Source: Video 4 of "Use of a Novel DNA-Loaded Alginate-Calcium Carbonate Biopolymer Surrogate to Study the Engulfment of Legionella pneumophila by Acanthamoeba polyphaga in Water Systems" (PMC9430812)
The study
The authors made alginate-calcium carbonate microparticles resembling the bacterium Legionella pneumophila in size, shape and surface properties, and test how trophozoites of the free-living amoeba Acanthamoeba polyphaga handle them, compared with the bacterium.

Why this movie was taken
It belongs to a series of confocal time-lapses of living trophozoites with surrogate particles, taken at set times of coculture; this one is most likely the 48 h time point. No bacteria are present. Amoebae were kept in dechlorinated, filter-sterilised tap water at 30°C, with particles added at 200 per amoeba. Single panel: bright field (grey) merged with fluorescence (red), which should be alizarin red-S, a dye binding calcium in the particles; the amoebae are unstained. The methods give one image every 15 s; no clock is printed. Scale bar 25 µm.

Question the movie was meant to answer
At this time of coculture, where are the surrogate particles relative to the trophozoites, and do the trophozoites' shape, movement or condition change during the recording?

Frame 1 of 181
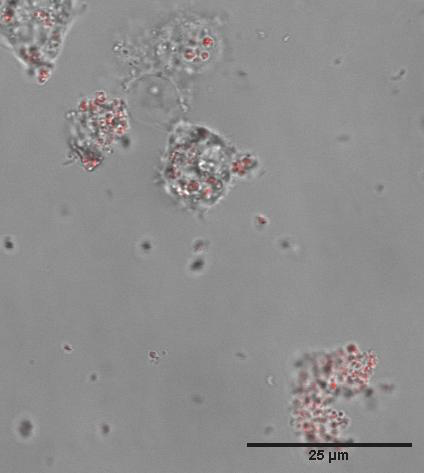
Acanthamoeba trophozoites feed by crawling with actin-driven pseudopodia and spiny acanthopodia, and by enclosing particles in phagosomes that normally fuse with acidic lysosomes. Here the prey is an inert, Legionella-sized alginate-calcium carbonate particle that cannot secrete bacterial effectors, so the recording probes the amoeba's own handling of it: uptake, retention, digestion or expulsion, and any cost to the cell. Alizarin red-S reports particle calcium.

Uptake has evidently already taken place, probably over many hours of coculture. The central trophozoite is compact, about 10 µm across, with short spiky projections and a granular cytoplasm; alizarin-positive bodies lie within its outline, probably in vacuoles, and another group sits in or on a lateral protrusion. The paler, spread cell above it holds three discrete labelled bodies, and a larger, partly visible cell also carries label, including at its tapering tip. A thin-walled sphere about 8 µm wide beside the pale cell could be a membrane bleb, a swollen vacuole or the ghost of a damaged cell.

The particle-packed mass to the left may be a loaded, rounded amoeba or a particle clump with debris. The larger distant cluster has no clear cell border and looks like an aggregate. A single plane cannot fully separate engulfed from surface-bound particles, and movement and viability cannot yet be judged.

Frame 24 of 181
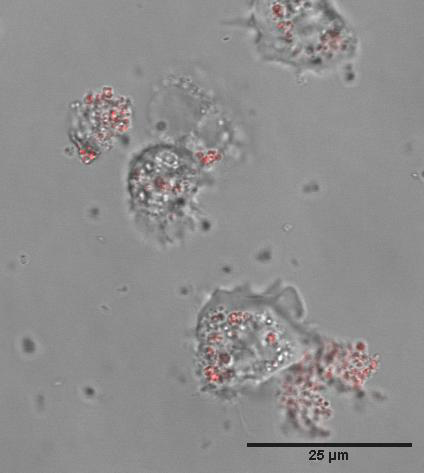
The trophozoites are alive and crawling with their particle load, so the ingested particles have not stopped actin-driven motility. Over about 6 minutes (at the stated 15 s interval), the central cell changes from a compact body with spikes all round to a polarised one, first stretching toward the particle mass, then extending a frilled front away from it. Its labelled bodies rearrange within the moving cytoplasm, supporting vacuolar containment. The lateral cluster is towed along and now sits at or just off the cell's edge, so it is more likely adherent particles than contents of a protrusion.

The pale cell is displaced bodily: its labelled lobe moves about 13 µm in the first 2 minutes, up to 7 µm in 15 s, and its rounded compartment later swings back about 10 µm. No clear pseudopod leads this, and it is faster than the crawling cells, so a loosely attached cell swinging passively is likelier than crawling. Its three labelled bodies vanish within one interval as that lobe blurs, so defocus is the simplest explanation, rather than release.

A loaded trophozoite has crawled in at roughly 10 µm/min, with a clear, broad hyaline pseudopod, and now touches the distant aggregate; uptake there is not shown. Another loaded cell enters as the first large one has left.

The particle mass tips over and rights itself within about 1.5 minutes without pseudopods, favouring a loosely tethered clump.

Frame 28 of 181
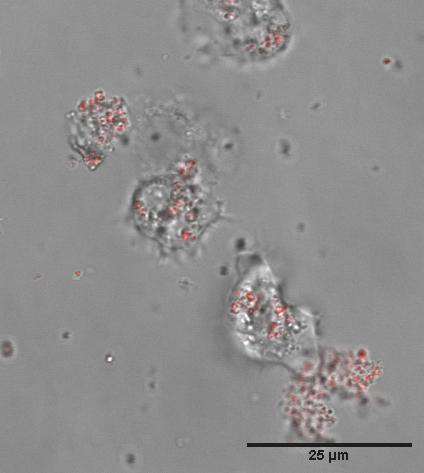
Three particle-loaded trophozoites keep crawling, each by pushing endoplasm into a new front while the rear contracts, here over about a minute. The one at the aggregate draws in its outer side and narrows, then throws a clear pseudopod toward the central cell. That pseudopod soon shortens and a second clear lobe opens beside the aggregate. The cell stays joined to the aggregate at one corner throughout, so adhesion there may be holding it. The aggregate neither moves nor visibly shrinks, so feeding is still unproven. Alizarin-positive bodies shift with the granular endoplasm and stay out of the clear lobes, probably because actin-rich cortex excludes large vacuoles.

The central cell advances about 4 µm as labelled contents flow into its frilled front. Its outside cluster trails at the rear, supporting adhesion. The uppermost cell travels about 10 µm with some label near its trailing edge.

The particle mass remains inert. The pale cell grows fainter, from defocus or deterioration.

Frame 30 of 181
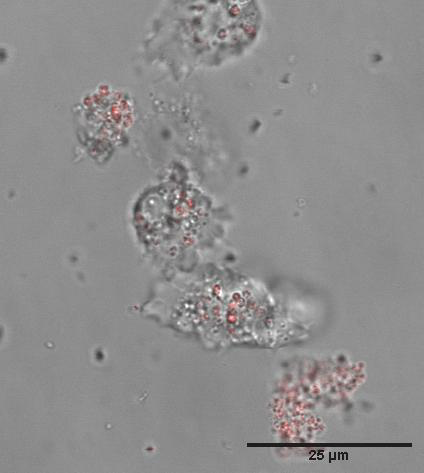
The trophozoite at the aggregate breaks free and crawls to the central cell, showing that its traction can overcome its grip on the particles. It first spreads clear lobes on opposite flanks while still attached. The aggregate shifts by only about 1-2 µm, within the range of its slow drift, so a tug by the contracting rear is possible but not shown. The cell then lets go and stretches to roughly 25 µm, its front advancing about 13 µm in 30 s. The aggregate stays behind with no obvious loss, so this contact gives no evidence of feeding. The labelled bodies travel with the cell's granular endoplasm, as expected for cargo in vacuoles. A defocused lobe on one flank suggests membrane raised out of the focal plane.

The central cell now meets this neighbour with small rounded lobes; contact does not show fusion or particle transfer. Its outside cluster keeps its outline but loses alizarin signal within one interval, more likely defocus than calcium dissolution. The uppermost cell spreads a clear fan, which becomes granular and spiny as the cell shifts that way.

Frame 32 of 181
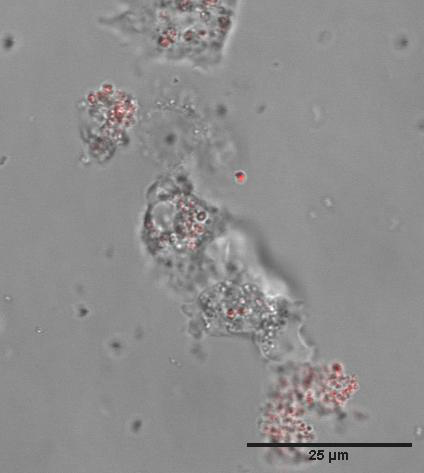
The trophozoite that had left the aggregate now reverses, showing how quickly Acanthamoeba can redistribute its actin-driven protrusion. Its front beside the central cell first becomes blunt while the opposite end extends. Within the next 15 s the old front shrinks to small ruffled remnants, and a broad clear pseudopod opens back toward the aggregate, reaching its border. Granules line up at the new lobe's base, probably because endoplasm is starting to stream into it. Only a few alizarin-positive bodies stay sharp; with part of the cell bulging out of focus against its neighbour, a change of plane is likelier than digestion or expulsion.

The central cell keeps its labelled bodies and a clear vacuole about 4 µm wide, possibly contractile, though no emptying is seen. The uppermost cell crawls on with its load, drawing out a pointed process.

The aggregate shifts another 1-2 µm with no cell holding it, so it drifts on its own. A free labelled particle appears near the pale cell, probably drifting into focus.

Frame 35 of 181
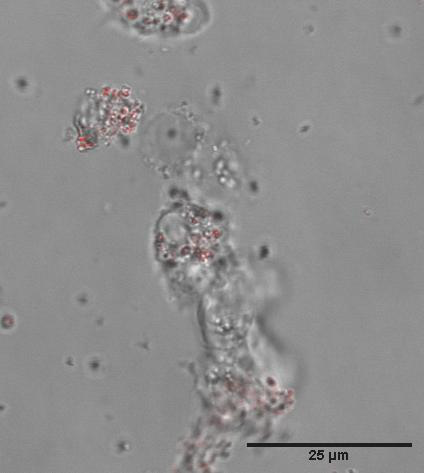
The trophozoite now completes its return to the aggregate and appears to move it. Its body first rounds up; within the next 15 s granular endoplasm fills the lobe reaching the particles, as expected when rear contraction drives cytoplasm into a new front. In the last 15 s the cell swings sideways, and the aggregate goes with it, shifting and turning by roughly 8-14 µm while the free-standing particle mass stays put. Such coupled movement is too large for the earlier slow drift and suggests that the cell grips the clump, probably through surface adhesion. Labelled particles now overlap its granular front, but no phagocytic cup is resolved, so they may lie against it rather than inside.

The central cell edges about 3-4 µm toward its neighbour as its labelled bodies rearrange; its vacuole still does not empty. The uppermost cell withdraws its pointed process, rounds its margin and is leaving the field. Refractile granules sharpen beside the pale cell, so its earlier fading was at least partly defocus.

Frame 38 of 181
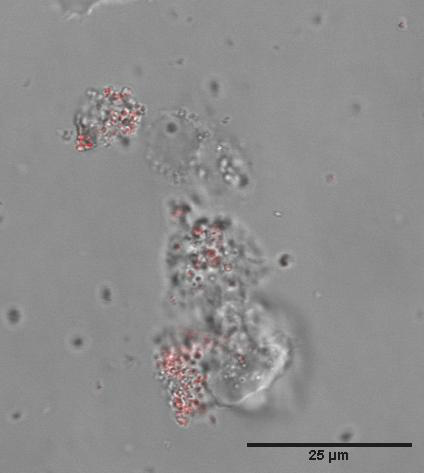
The trophozoite keeps dragging the aggregate while rebuilding itself on the far side of the clump. It first divides between a rounded lobe near the central cell and a smooth, clear front on the opposite side. The rounded lobe then shrinks while the front widens and fills with granules, as expected if rear contraction drives endoplasm forward. The aggregate is pulled about 10 µm toward the central cell, strengthening the case for adhesion. Particles that overlapped the cell midway now lie mostly along its flank, leaving only a few labelled bodies within its outline, so wholesale engulfment is not supported.

The central cell spreads and shows fine spiny projections. Its clear vacuole persists, then disappears within one interval: contractile discharge is possible, but a change of focal plane is equally plausible. Its trailing outside cluster regains alizarin signal, so the earlier loss was defocus rather than calcium dissolution. The uppermost cell has almost left, showing only a spiny clear margin; the pale cell stays put.

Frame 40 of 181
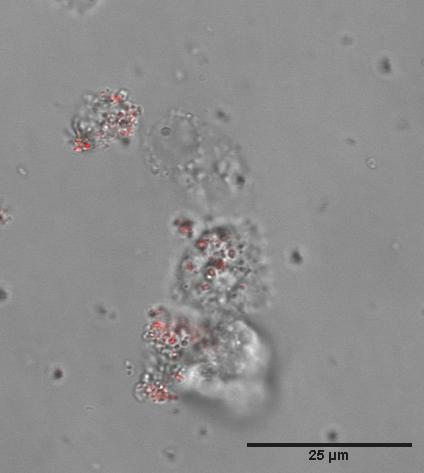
The trophozoite gripping the aggregate now deforms it rather than just towing it. The cell first fills its smooth, clear front with granular endoplasm and rounds up; in the next 15 s its outer flank pulls in by about 3 µm and a lobe presses in beside the particles. The aggregate bends into two labelled clusters bridged by dimmer granules, its lower end shifting about 5 µm, so it is probably a loose, sticky clump that yields to cortical contraction or pushing. Much of the cell now bulges out of focus. Blurred label overlaps its near edge, but may lie above or below the cell, so uptake remains unresolved.

The central cell rounds up, with several labelled bodies sharply resolved as rings inside its granular cytoplasm, consistent with particles held in separate vacuoles. Its outside cluster shifts about 2-3 µm with it, again suggesting tethering. The pale cell shows no pseudopods and remains in place.

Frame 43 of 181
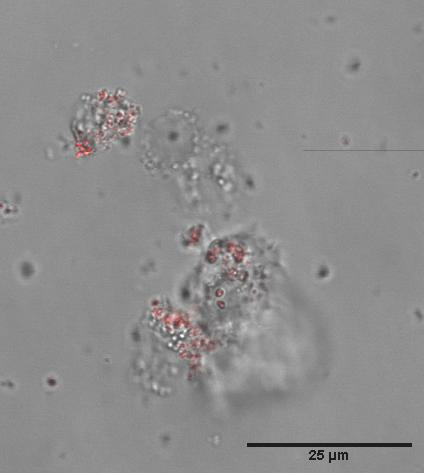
The trophozoite at the aggregate keeps its grip while raising a broad clear lobe away from the clump, over about 45 s. Its body first stretches away and the clump's two labelled arms converge on it. In the next 15 s the lower arm leaves focus, so the sharp part of the clump becomes a compact band against the cell. A faint granular zone then marks the place where that arm lay, so the arm has most likely tipped out of the focal plane as adhesion and cortical contraction pull on the clump; nothing shows a cell lobe wrapping the particles, and no phagocytic cup is resolved.

The central cell narrows and stretches toward this neighbour until their borders blur together. Its alizarin-positive bodies stream the same way, two still sharp as separate rings, so contact, not fusion, remains the safer reading. Its outside cluster again follows.

The pale cell does not crawl; a dark body jitters within its rounded clear compartment by about 1 µm, suggesting Brownian motion in fluid.

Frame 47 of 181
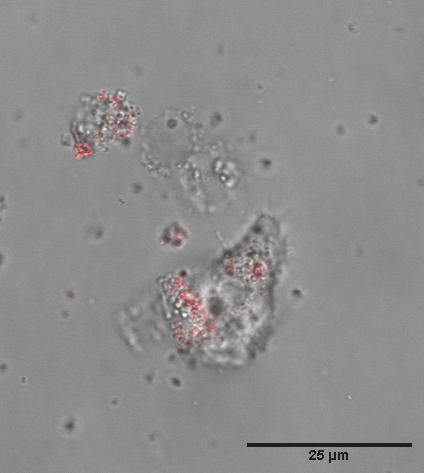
The two trophozoites pull into closer apposition, and the one holding the aggregate contracts strongly. At first a clear constriction separates it from the central cell, supporting two cells in contact. Its broad, raised lobe then folds and shrinks toward the clump within about 45 s, as expected when a hyaline lobe retracts under cortical contraction. The aggregate swings to lie along the flank, still a compact band in focus, so adhesion continues but engulfment is not shown.

The central cell extends a spiny front away from the clump. The border between the cells is no longer resolved, which probably reflects overlap rather than fusion. A clear vacuole, reappearing at 3-4 µm, fits contractile-vacuole filling, though focus also changes.

The central cell's outside cluster is now left about 5 µm away, so its attachment has given way. A fine process, perhaps an acanthopodium or retraction fibre, still points toward it.

The faint zone beyond the aggregate briefly sharpens into alizarin-positive granules, showing that it is a defocused part of the same clump. The pale cell remains stationary.

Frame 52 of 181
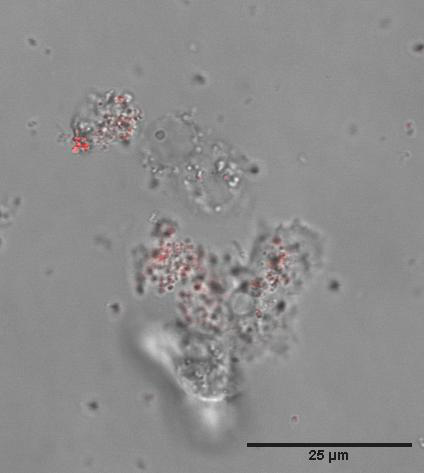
The trophozoite holding the aggregate repolarises and thrusts a new front out from beneath or over the clump. It first raises a blurred clear lobe beside the particles. Within the next 15 s a smooth, sharp-edged pseudopod reaches about 13 µm beyond them, and fine granules fill it, as expected when cortical contraction drives endoplasm forward. It then shortens and rounds over about 30 s as blurred lobes rise on its sides. The exposed cytoplasm carries little alizarin signal, but most of the cell is raised out of focus, so its load cannot be judged here; the clump itself stays outside.

The aggregate partly unfolds: its faint outer part swings toward the abandoned cluster and sharpens into alizarin-positive particles joined to the main band. The clump now meets that cluster, so crawling also reshapes and gathers uneaten particles.

A clear boundary again separates the central cell, arguing against fusion. That cell fans out a spiny front as its labelled bodies shift forward. Its vacuole persists at 3-4 µm without visible discharge. The pale cell stays put.

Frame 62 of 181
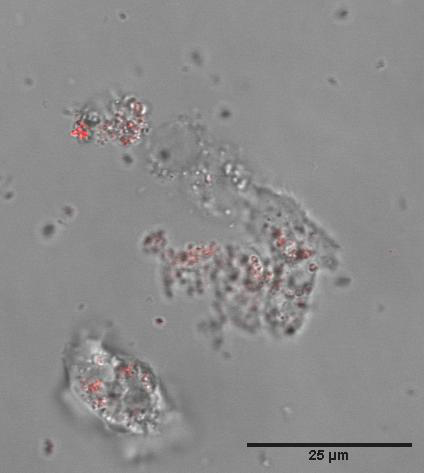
The trophozoite that had been working the aggregate lets go and crawls away, carrying its own particle load but leaving the clump behind. Within 30 s it flattens to about 22 µm and spreads a broad hyaline front. Many alizarin-positive bodies come into focus in its granular endoplasm beside a clear vacuole. Because the cell arrived loaded, this load does not show fresh feeding. The cell then contracts into a narrower body, breaks contact within about 75 s, and ends roughly 14 µm away after 2.5 min, with its labelled bodies retained. A labelled particle briefly appears just outside its edge; expulsion was not seen, so drift is equally possible.

The central cell now lies along the abandoned clump, its vacuole persisting for most of the interval. It finally throws a sharp-edged lamella toward the pale cell, reaching its border. The pale cell does not crawl. The particle mass tips on its tethered end, so that its particles spread into view without pseudopods, favouring a clump.

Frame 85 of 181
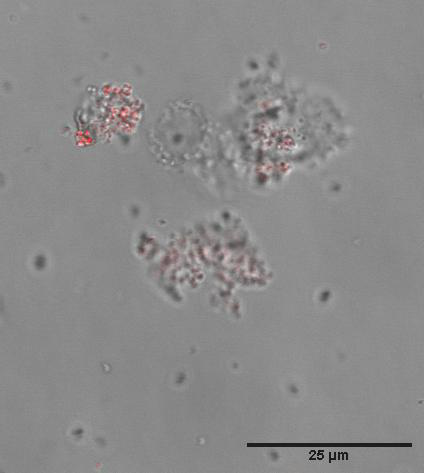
The central trophozoite now abandons the aggregate too, so neither feeding contact has visibly consumed it. After its lamella shortens, the cell gathers its alizarin-positive bodies at the end still beside the clump, detaches, and crawls about 20 µm over nearly 6 minutes to overlap the pale cell. The load trails behind a clear, ruffled front. Most of it moves with the cytoplasm, as expected for vacuolar cargo, but some bodies project beyond the trailing edge and may be held on the surface.

A clear compartment about 4-5 µm wide forms at the cell's outer side and is lost within 15 s, then forms again and is lost again about 3 minutes later. Neighbouring bodies stay in focus both times, so filling and discharge of a contractile vacuole is now likelier than defocus.

Without cells gripping it, the clump keeps its shape and drifts only a few micrometres, supporting traction as the cause of its earlier swings. A small labelled cluster separates, then drifts back against it. The other trophozoite rounds, spreads clear lobes and leaves the field still loaded.

The particle mass swings back within about 30 s to the arrangement it had before tipping, particle for particle, as a cohesive clump would and a crawling cell would not. The pale cell's dark body shifts inside its rounded compartment, but the cell extends no pseudopods.

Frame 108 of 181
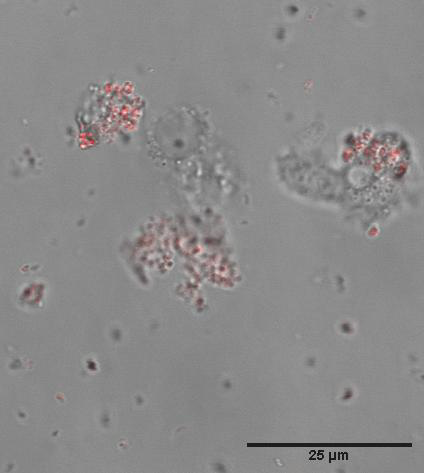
The central trophozoite leaves the pale cell with its alizarin-positive load intact, crawling about 15 µm net in just under 6 minutes and turning as it goes. Its granular, largely unlabelled front first points away from the pale cell, then a new front swings sideways and finally extends back toward where it came from. The load packs into the opposite end of the cell, probably because bulky vacuoles stay behind the actin-rich cortex; a separate group bulges past the cell outline and may be stuck outside. Between load and front a clear vacuole swells to nearly 4 µm and shrinks or vanishes within 15-30 s, twice, about 2 minutes apart, then refills to 3.5 µm while nearby bodies stay sharp. This is contractile-vacuole behaviour: in Acanthamoeba the organelle collects excess water and expels it (PMC10100856). A labelled particle lies just off the edge at the end, but expulsion was not seen.

As its flank withdraws, a faint, unlabelled strip about 13 µm long becomes visible beside it: possibly membrane left behind, or debris it had covered.

With its neighbour gone, the pale cell's refractile granular region shifts about 4 µm to meet the aggregate. This is probably passive recoil, as no clear pseudopod forms. Its dark body again sits off-centre, favouring a mobile inclusion.

The aggregate persists, but its small satellite cluster drifts about 20 µm away untouched by any cell. The particle mass tips and rights itself again without crawling, favouring a clump.

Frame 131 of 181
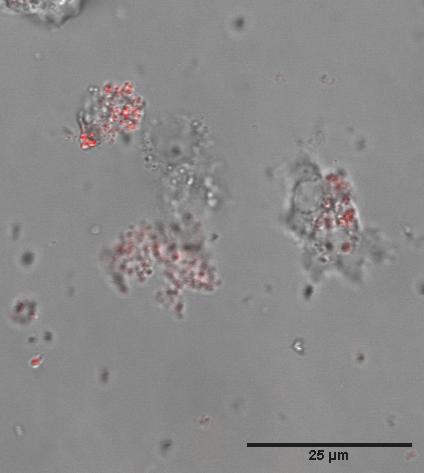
The central trophozoite switches direction again, still carrying its alizarin-positive load. It first swings its granular, unlabelled front away from the aggregate; after nearly 3 minutes a spiny second front opens on the opposite flank. The two compete until the old one shrinks to ragged remnants, probably because cortical contraction sends endoplasm into the new front. Labelled bodies redistribute along the cell's flank, as expected for mobile vacuoles, while one group keeps to the outer edge, partly beyond the outline, and may be surface-bound.

The contractile vacuole, between load and front, completes two cycles. It swells to 4.6 µm and contracts to 1.7 µm within 30 s, refills to 4 µm, contracts again to 1.7 µm 2 minutes after the first contraction, and is back near 4.6 µm at the end. Slow filling, rapid shrinkage and sharply focused neighbours rule against a focus effect, so this loaded cell is still pumping out water in its dilute medium. Free labelled particles appear near the cell only briefly, favouring drift over expulsion.

Another trophozoite crawls in past the particle mass, with some label visible. Within that mass the particles barely rearrange, arguing against active streaming. The pale cell's rounded compartment loses its crisp border, through defocus or deterioration; the aggregate drifts about 3 µm, intact.

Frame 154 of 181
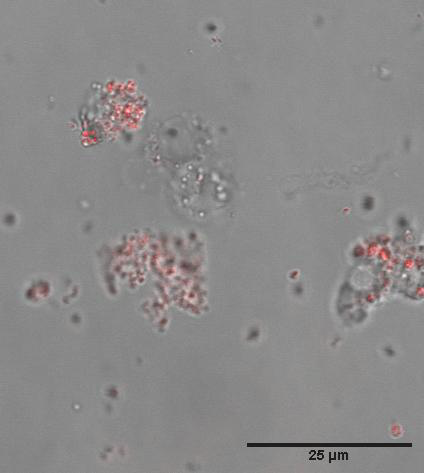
The central trophozoite settles the contest between its two fronts and crawls away from the aggregate, its labelled load advancing about 11 µm in just under 6 minutes as the leading front leaves the field. One flank spreads a broad clear lobe while a spiny process still extends from another. Granular endoplasm and alizarin-positive bodies then stream into the lobe, and the process shortens to a rounded stub, probably as rear contraction drives cytoplasm into the winning front. Ringed bodies shift between the cell's arms, consistent with mobile vacuoles. Others sit as a knobbly row outside the clear margin and are towed along, so part of the load is probably stuck to the surface.

The contractile vacuole vanishes within 15 s, refills to about 4.4 µm over roughly 3 minutes, vanishes again within 15 s, and is back at 3.5 µm by the end. Labelled bodies beside it stay sharp at both losses, so discharge is the best reading.

Where the cell has withdrawn, a thin, flexible, unlabelled strip about 18 µm long is left swinging in place. It may be membrane from a retracted flank; crawling Dictyostelium is known to leave retraction fibres (PMC12887596).

The other trophozoite leaves the field. The pale cell's rounded compartment regains its crisp border, so its earlier loss was defocus, not deterioration; the cell still forms no pseudopods. The aggregate turns and drifts a few micrometres untouched, and the particle mass barely changes.

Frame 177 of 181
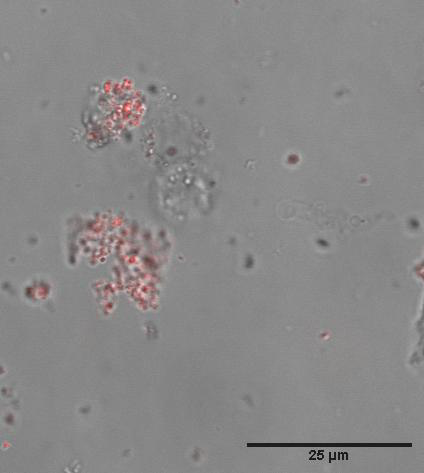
The central trophozoite crawls out of the field with its load, so no crawling amoeba remains in view except its edge. Its rear withdraws about 11 µm in just under 6 minutes, as expected when cortical contraction retracts the tail behind an advancing front. The smooth rear margin now separates two kinds of load: some alizarin-positive bodies lie inside it, while a row of larger ones sits plainly outside it and is dragged along, so these are adherent rather than engulfed. None is seen to come off. The contractile vacuole, about 4 µm wide, empties within 15 s near the start, and a clear space of similar size re-forms over about 2 minutes before the cell is nearly gone.

The untouched aggregate keeps its shape but drifts steadily about 5-6 µm, while the particle mass stays put, probably because it adheres to the substrate. The mass neither crawls nor streams, favouring a clump. The thin unlabelled strip stays where the cell had been and sways without being pulled after it.

The pale cell's granular region shifts 2-3 µm the same way as the aggregate, without a pseudopod, so passive displacement is likely. Its rounded compartment stays in place. The dark body there now lies about 3 µm away and looks faintly alizarin-positive: possibly an enclosed surrogate particle, or a defocused free one passing over.

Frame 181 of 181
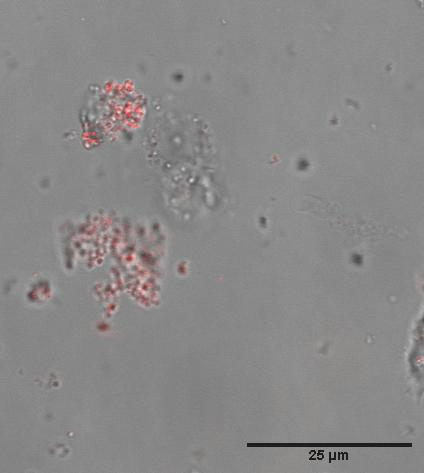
The departing trophozoite is still changing shape at the edge of view: over this last minute its margin shifts about 5 µm along the border, with an alizarin-positive body at it, so motility and load persist to the end. Nothing else crawls. The thin strip left in the cell's wake still sways in place.

In the pale cell, the small body stays within the rounded compartment, jittering by up to 2 µm and alternating between dark and bright as it leaves and re-enters focus. This favours a trapped inclusion over the passing particle suggested earlier, though its label does not persist. The cell forms no pseudopod, so its viability stays unproven.

The aggregate and particle mass hold their form. A free labelled particle ends beside the aggregate's tip; sticking is possible but unproven.

Across about 45 minutes, loaded trophozoites crawled, repolarised and dragged particles without permanently rounding up, lysing or visibly expelling cargo, and one kept its contractile vacuole cycling. Particles lay apparently inside cells, stuck to a moving cell's surface, and in uneaten clumps; new engulfment and digestion were not demonstrated.

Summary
Acanthamoeba trophozoites crawl by extending actin-rich pseudopodia while the contracting rear drives endoplasm forward. Engulfed particles ride in that endoplasm, probably in vacuoles. At 15 s per frame the recording lasts about 45 min. Trophozoites already carried alizarin-positive bodies at 0 min, so uptake came first. By 6 min several loaded cells were crawling. One reached the particle aggregate, left it for its neighbour at 7 min, and reversed at 7.75 min. From about 8.5 to 12.75 min it gripped, swung and reshaped the clump, then left by 15 min. The central cell left the clump by 21 min, repeatedly switched fronts between 21 and 38 min, and was nearly out of view by 45 min, still loaded and with its contractile vacuole cycling every 2-3.5 min. The released clump only drifted and turned. A pale cell was displaced about 13 µm in the first 2 min, probably passively, and never formed a clear pseudopod. No engulfment, expulsion, lysis or cell fusion was resolved.

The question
The movie answers the question partly. Particles are apparently inside trophozoites (frames 1, 32 and 108), on or beside their surfaces (1, 47, and clearly outside a moving cell's margin at 158-170), and free or in uneaten clumps (1, 108, 181). Labelled bodies moving with the endoplasm support internalisation, but a single plane cannot place every particle, and part of a moving cell's load can be surface-held. Crawling trophozoites change shape and direction repeatedly (24–62, 108–154) without rounding up permanently, and one keeps pumping its contractile vacuole, so carrying particles did not visibly impair them over 45 min. The pale cell does not crawl, and its viability is unknown. The particle mass beside it tips and rights itself with the same particle arrangement (13–20, 57–73, 88–103) and lacks the smooth outline of rounded, loaded amoebae in another movie of this study, so it is most likely a tethered clump. Without particle-free controls or a viability dye, subtler harm cannot be judged.

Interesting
First, the central cell's clear vacuole fills over one to three minutes to about 4-4.6 µm and shrinks or vanishes within 15-30 s, seven times between frames 94 and 157, while nearby bodies stay in focus. I am fairly confident this is contractile-vacuole discharge continuing despite the load. Faster volumetric imaging at different osmolarities, with and without particles, would show whether the load alters its rate.

Second, trophozoites drag and reshape the aggregate (frames 35–52) yet leave it without visible consumption. I am fairly sure they exert traction through adhesion. Why they leave is open: satiety, clump size or poor recognition are guesses. Comparing starved and preloaded cells, with dispersed or clumped particles and mannose to block lectin binding, would separate these.

Third, a thin, unlabelled strip appears beside the central cell's withdrawing flank (frames 99–101) and stays behind, about 18 µm long, to the end. It may be membrane left by retraction, or debris; confidence is low. A membrane dye would decide. The pale cell's three labelled bodies (frames 1–9) vanish within one frame as that part blurs, and similar bodies later show only faint label (52–64), so focus explains most of this and calcium loss is unproven.

